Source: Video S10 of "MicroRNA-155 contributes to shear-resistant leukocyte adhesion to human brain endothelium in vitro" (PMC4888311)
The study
The authors use a flow chamber to test whether microRNA-155 in human brain endothelial cells (hCMEC/D3 line) affects how T cells (Jurkat line) and monocytes (THP-1 line) interact with the endothelium under shear like that in venules.

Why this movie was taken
It is a control condition. The hCMEC/D3 monolayer was transfected with scrambled pre-miR and treated with TNFα and IFNγ (1 ng/ml, 24 h). Jurkat cells labelled with the dye CMFDA (green, FITC channel) are drawn through the channel at 0.5 dyn/cm² for 5 min, then flow is raised to 1.5 dyn/cm² for 30 s. Single panel; the endothelium is unlabelled in this channel. Small green arrowheads are added annotations, not cells; this caption does not explain them. Objective 10x, field 640 × 480 µm, stated rate 40 images per min (phase-contrast and FITC), recording time 5.5 min. No clock, scale bar or treatment label is visible in the frames supplied.

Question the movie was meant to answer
How do Jurkat cells behave on cytokine-treated control endothelium under flow, and how many, if any, stay in place when shear changes?

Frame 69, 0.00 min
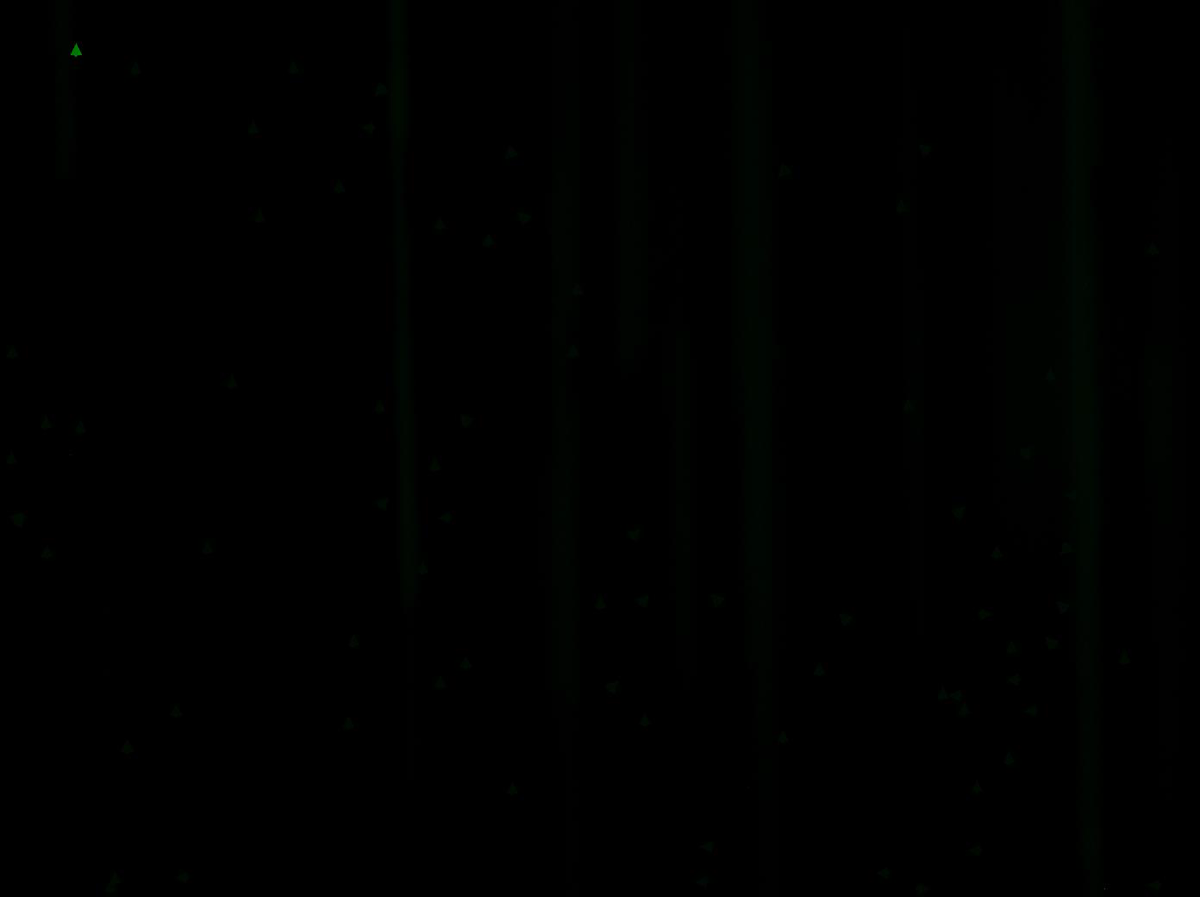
The system is a model venule: a monolayer of human brain endothelial cells (hCMEC/D3), unlabelled here, lines a flow channel through which CMFDA-loaded Jurkat T cells are drawn. In other work, TNFα and IFNγ make brain endothelium display more VCAM-1 and ICAM-1, which the T-cell integrins VLA-4 and LFA-1 bind. A T cell that touches the wall can form brief bonds that slow it, then stronger integrin bonds that arrest it, while drag from the flow pulls it away. Scrambled pre-miR leaves the endothelium's own cytokine response without added miR-155, giving the baseline. Five minutes at 0.5 dyn/cm² let T cells accumulate; the step to 1.5 dyn/cm² then tests how well their bonds hold.

At this moment T cells are arriving and passing, with no clear capture. Each travels far enough during one exposure to smear into a long streak along the flow, some crossing most of the field, and no compact, stationary labelled cell stands out. The fainter, broader streaks are probably cells further above the endothelium, out of focus and out of reach of its adhesion molecules. The scattered arrowheads are annotations, so they do not count as adherent cells. The endothelium therefore starts essentially bare of visible T cells.

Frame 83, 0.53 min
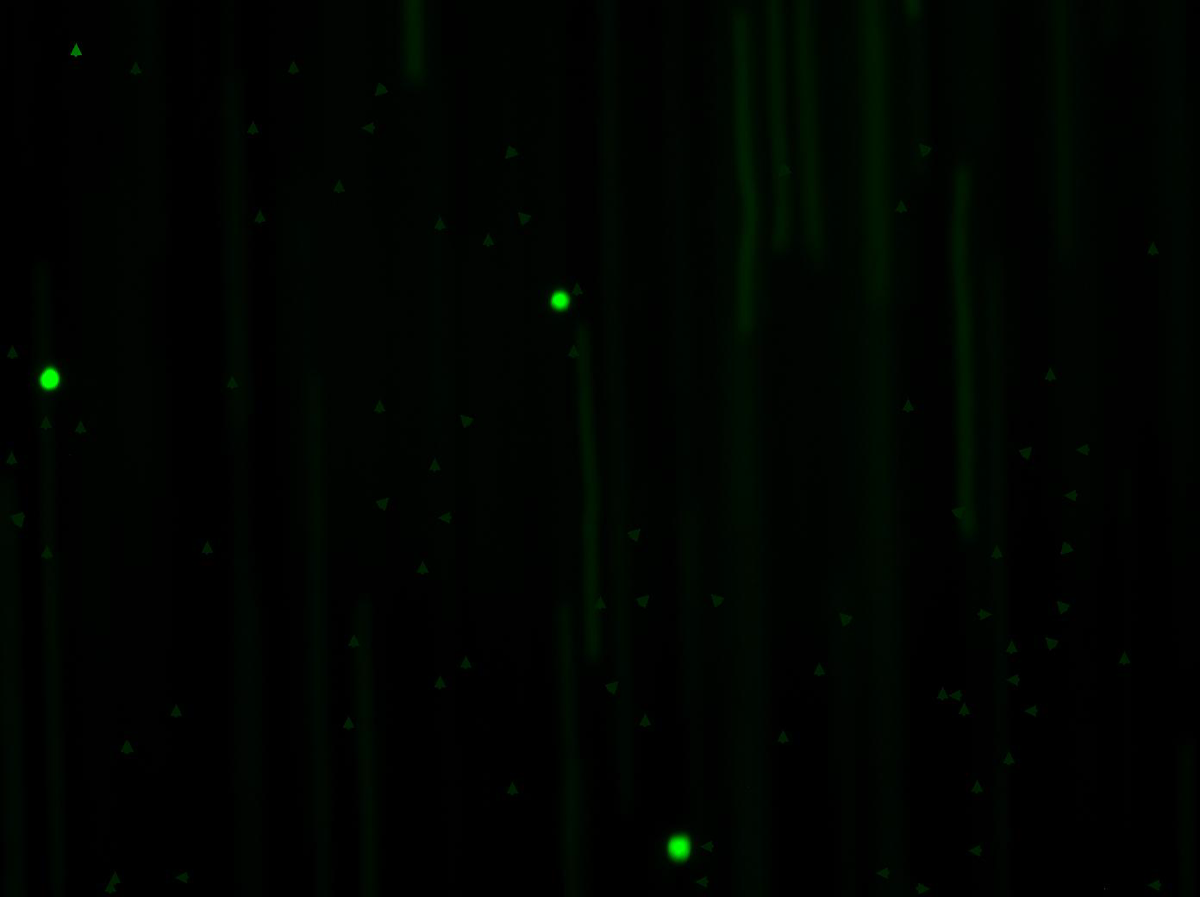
The endothelium has begun capturing T cells from the flow. Three compact, round Jurkat cells now sit in separate places that were empty about 4 s earlier, while their neighbours still smear into streaks. Flow therefore continues, and local bonds are probably holding these three. VLA-4 binding VCAM-1 on the cytokine-treated endothelium is a likely cause, with LFA-1 and ICAM-1 perhaps contributing, but the movie does not show the molecules. One sharp frame cannot separate firm arrest from a brief tether. Their round outlines give no sign yet of spreading.

More T cells are passing, and many leave shorter, sharper streaks than at the start, so more are probably travelling slowly close to the wall, where bonds can form. Their brightening is weaker evidence, because the annotations brighten too. Each captured cell lies beside an arrowhead that was there beforehand, so the arrowheads may mark sites of capture.

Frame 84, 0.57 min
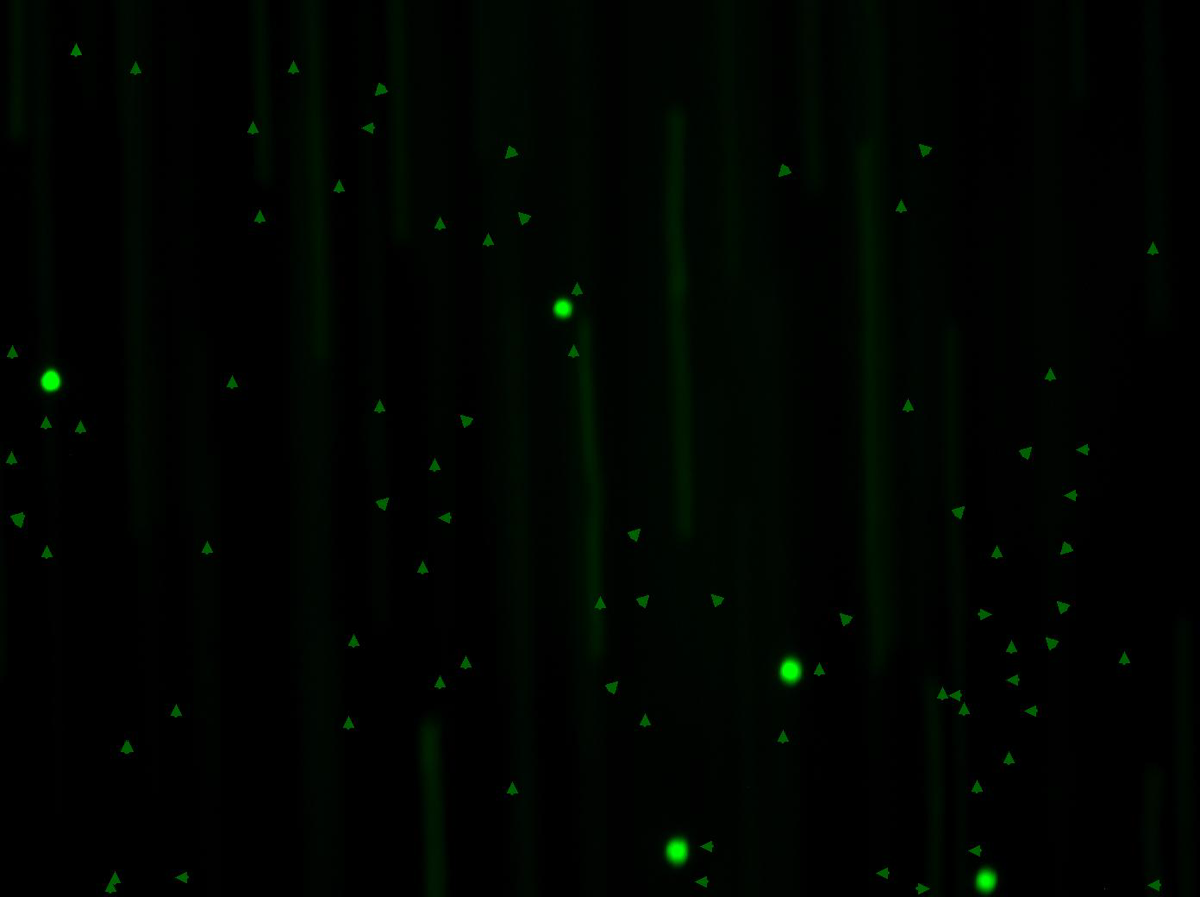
The endothelium is capturing T cells faster than they leave. Two more round Jurkat cells have appeared on previously empty endothelium about 2 s later, bringing the visible total to five, and none of the first three has been lost. Nearby cells still streak past, so those first three have resisted continuing drag, most likely through integrin bonds, although the movie cannot identify the molecules.

Their hold is not identical. The cell near the edge of the field keeps its place, while the upper central one has shifted about 4 µm along the flow axis, less than half its diameter. This is far slower than the passing cells, so it is probably still bound and creeping as some bonds break and others form, or settling as its tethers stretch. All five cells remain compact, with no sign of spreading. Both newcomers again sit beside arrowheads already present, supporting the idea that these mark capture sites.

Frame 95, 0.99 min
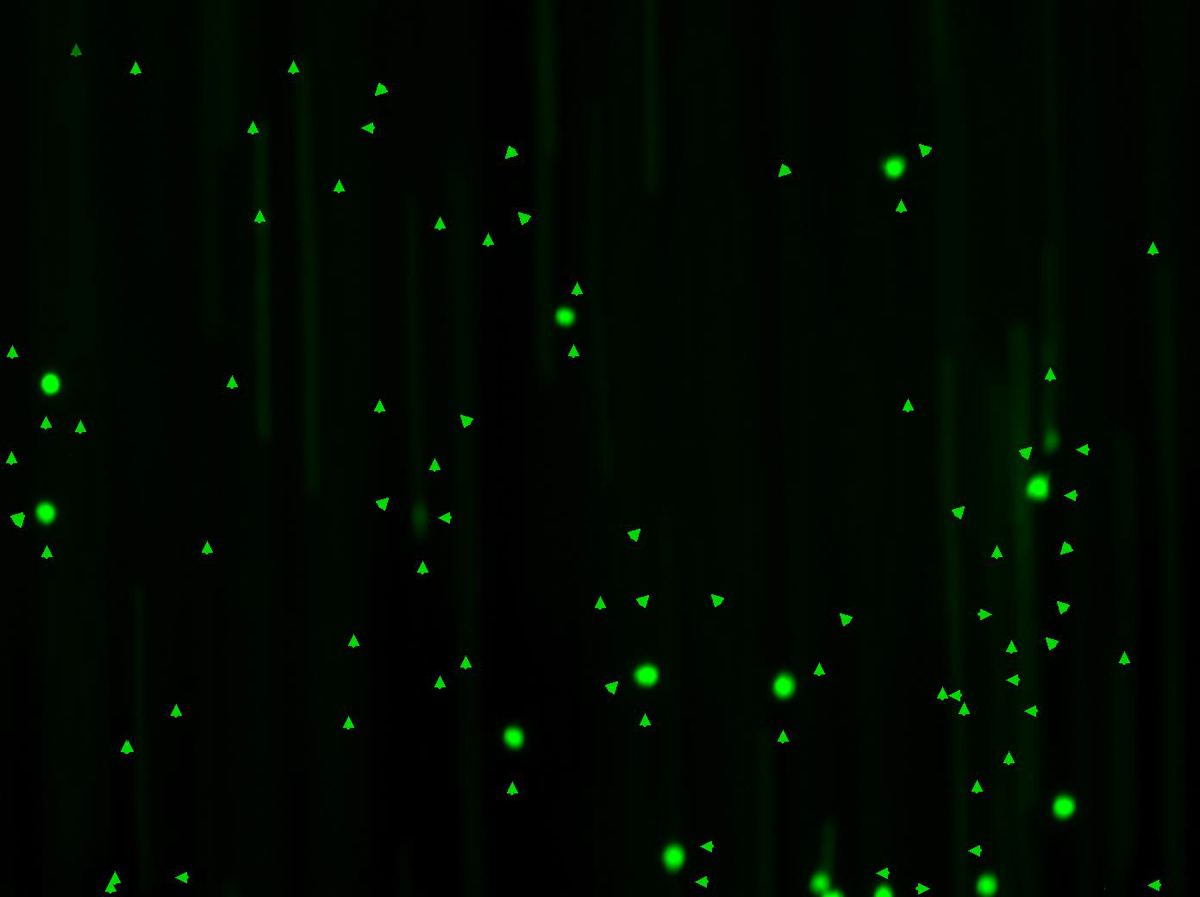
The endothelium keeps capturing T cells and losing none: over about 25 s the compact cells rise from five to about fourteen, with all five earlier cells still present while others streak past. Capture is a slowing-down rather than an instant stop. One newcomer near the right edge first appears as a short smear, moves about 20 µm in roughly 5 s, then creeps only a few micrometres. Another on the left slides about 10 µm and then holds. Short-lived bonds, perhaps VLA-4 with VCAM-1, probably brake these cells before stronger integrin binding arrests them, although chemokine-triggered LFA-1 activation remains unseen.

The older cells have shifted about 2–9 µm, all in the direction the newcomers slide. That fits drag pulling bound cells downstream better than active crawling, and their round outlines show no clear polarization. Two dim, short smears may be cells slowing now. One newly arrested cell has no arrowhead close by, which weakens the idea that arrowheads mark every capture site.

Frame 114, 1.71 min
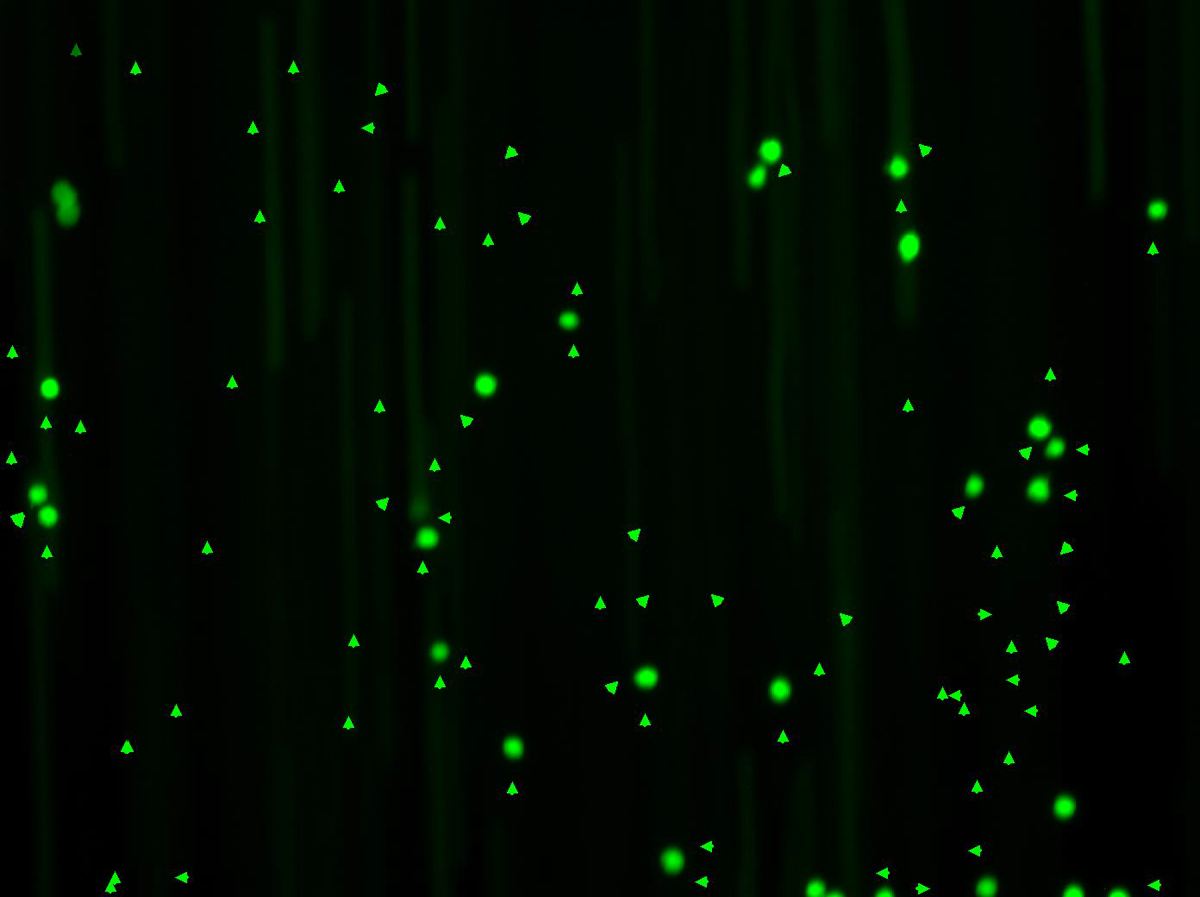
The cytokine-treated endothelium is still gaining T cells without visibly exhausting its binding sites. Held or slowly moving cells roughly double, from about fourteen to twenty-eight in 43 s, while all fourteen earlier cells remain. Those older cells slip by 5 µm or less, so their bonds are probably resisting low shear well.

Braking differs between newcomers. The one near the right edge slides about 10 µm over 16 s, then practically stops, as expected if brief bonds give way to firmer integrin adhesion. Another brakes far more abruptly just downstream of a held cell: it jumps about 25 µm in roughly 2 s, then covers only about 3 µm in the next 5 s, so its bonds have only just begun to hold. A slowly moving cell seen briefly at the downstream left has gone, showing that not every contact leads to lasting capture.

Several newcomers sit against held cells, although one in the upper part of the field has only just touched its neighbour, so its capture is unproven. Local adhesion-rich endothelium, altered flow or T-cell–T-cell tethering could explain this, as could chance. The T cells show no clear spreading or polarization.

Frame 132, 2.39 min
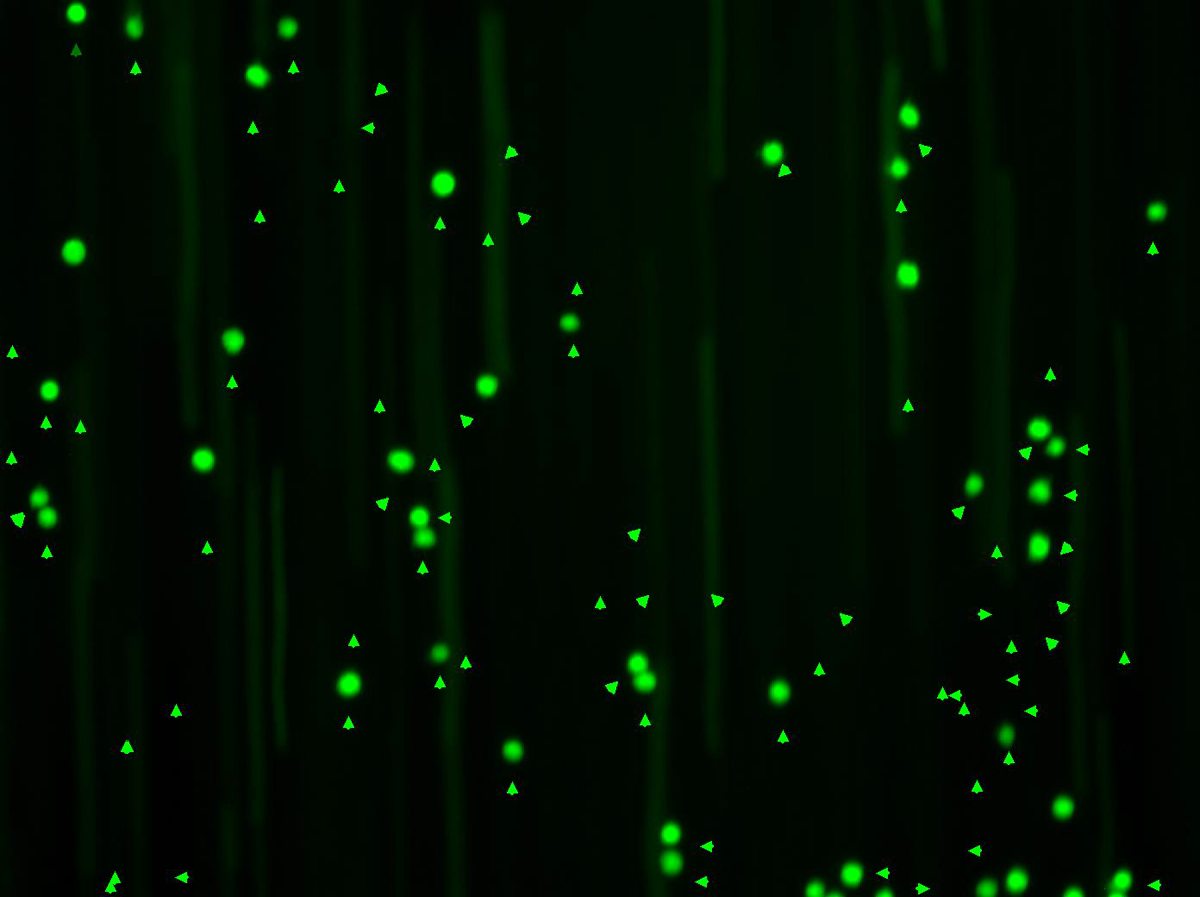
The endothelium keeps capturing T cells at a steady pace and keeps those it had firmly caught, while one fresh contact fails. Held cells rise from about twenty-eight to roughly forty-four in 41 s, so binding sites are still not limiting. The T cell that had just touched a held neighbour in the upper part of the field is gone about 2 s later while the neighbour stays. That is a touch that never became arrest, not the loss of an adherent cell; it probably formed too few bonds to outlast the drag.

The cell near the left edge brakes clearly: it moves about 20 µm in 7 s, then only about 9 µm over the next 34 s. The upper-right cell that had just braked holds for nearly 30 s, then slips about 15 µm without leaving. Its bonds probably broke and re-formed downstream; disturbance from a T cell newly caught upstream is another possibility. Most older cells shift only 1–2 µm, consistent with integrin adhesion strengthening, though the molecules are unseen. Most newcomers stop beside existing arrowheads, and all remain compact.

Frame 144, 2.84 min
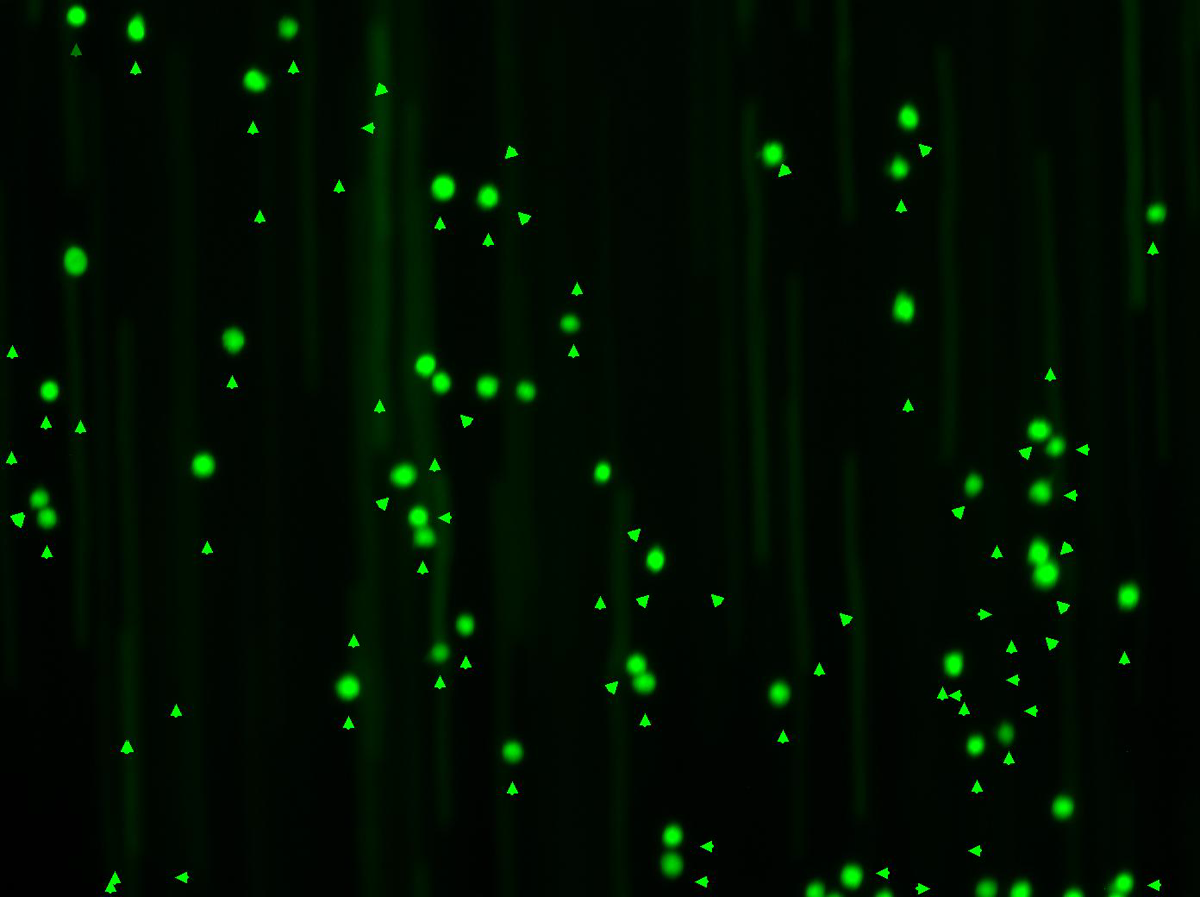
The endothelium keeps adding T cells at an unchanged pace and loses none that I can follow: held or creeping cells rise from about forty-four to fifty-five in 27 s. Free binding area is therefore still not limiting, and at this low shear the bonds are outlasting the drag.

The cells differ in how they hold. Two newcomers on the right stop within one sampling step and then shift only about 2 µm. One in the centre creeps about 15 µm in 13 s without stopping, and an established upper-right cell slides about 18 µm at a fairly even pace. Steady slip suggests bonds breaking and re-forming in balance, perhaps with less active integrin or sparser ligand beneath these cells.

One newcomer first overlaps a held cell, then sits just downstream of it, so T-cell contact or disturbed flow may have aided its capture. Several creeping cells head toward arrowheads farther downstream, so these probably mark later positions rather than capture sites.

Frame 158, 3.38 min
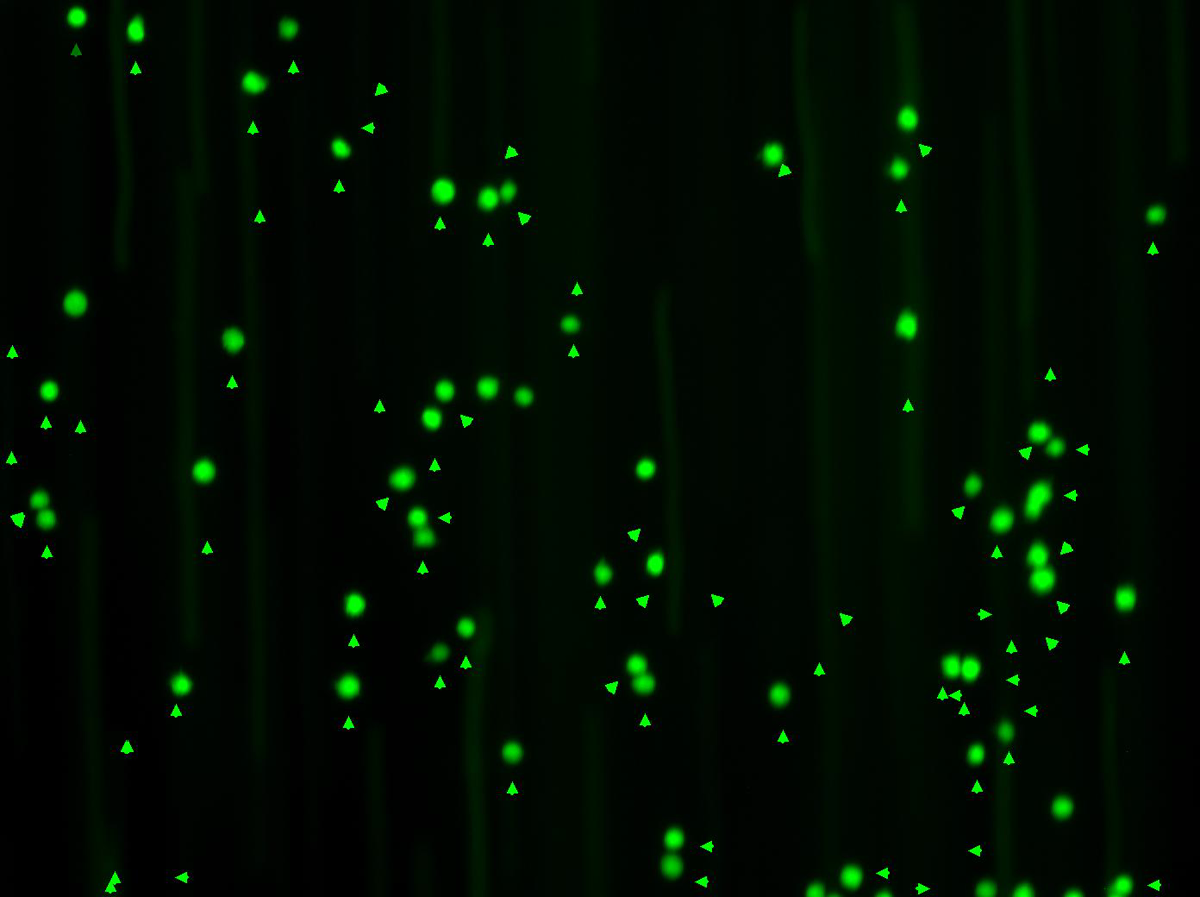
The endothelium still gains T cells and keeps every established one, so its failures here are at first contact: held or slowing cells rise from about fifty-five to sixty-three in 32 s. Net gain is slower than before, but such small numbers could reflect chance or fewer cells reaching the wall; most of the endothelium remains bare.

A central cell that had only just touched down is gone about 2 s later, and a different cell is caught farther downstream about 20 s after that first contact. On the left, a two-lobed body, perhaps two T cells stuck together or one finishing division, rests for about 2 s almost without moving, then jumps during one exposure and is gone. In both cases the bonds were probably too few or too brief.

One cell slips around a held neighbour, moving about 22 µm in 11 s before nearly stopping, so its bonds probably re-formed and strengthened. The upper-left cell does the reverse, speeding up to cover about 15 µm in the last 11 s, presumably as bonds break faster than they form. Three newcomers lodge against held cells. None visibly spreads.

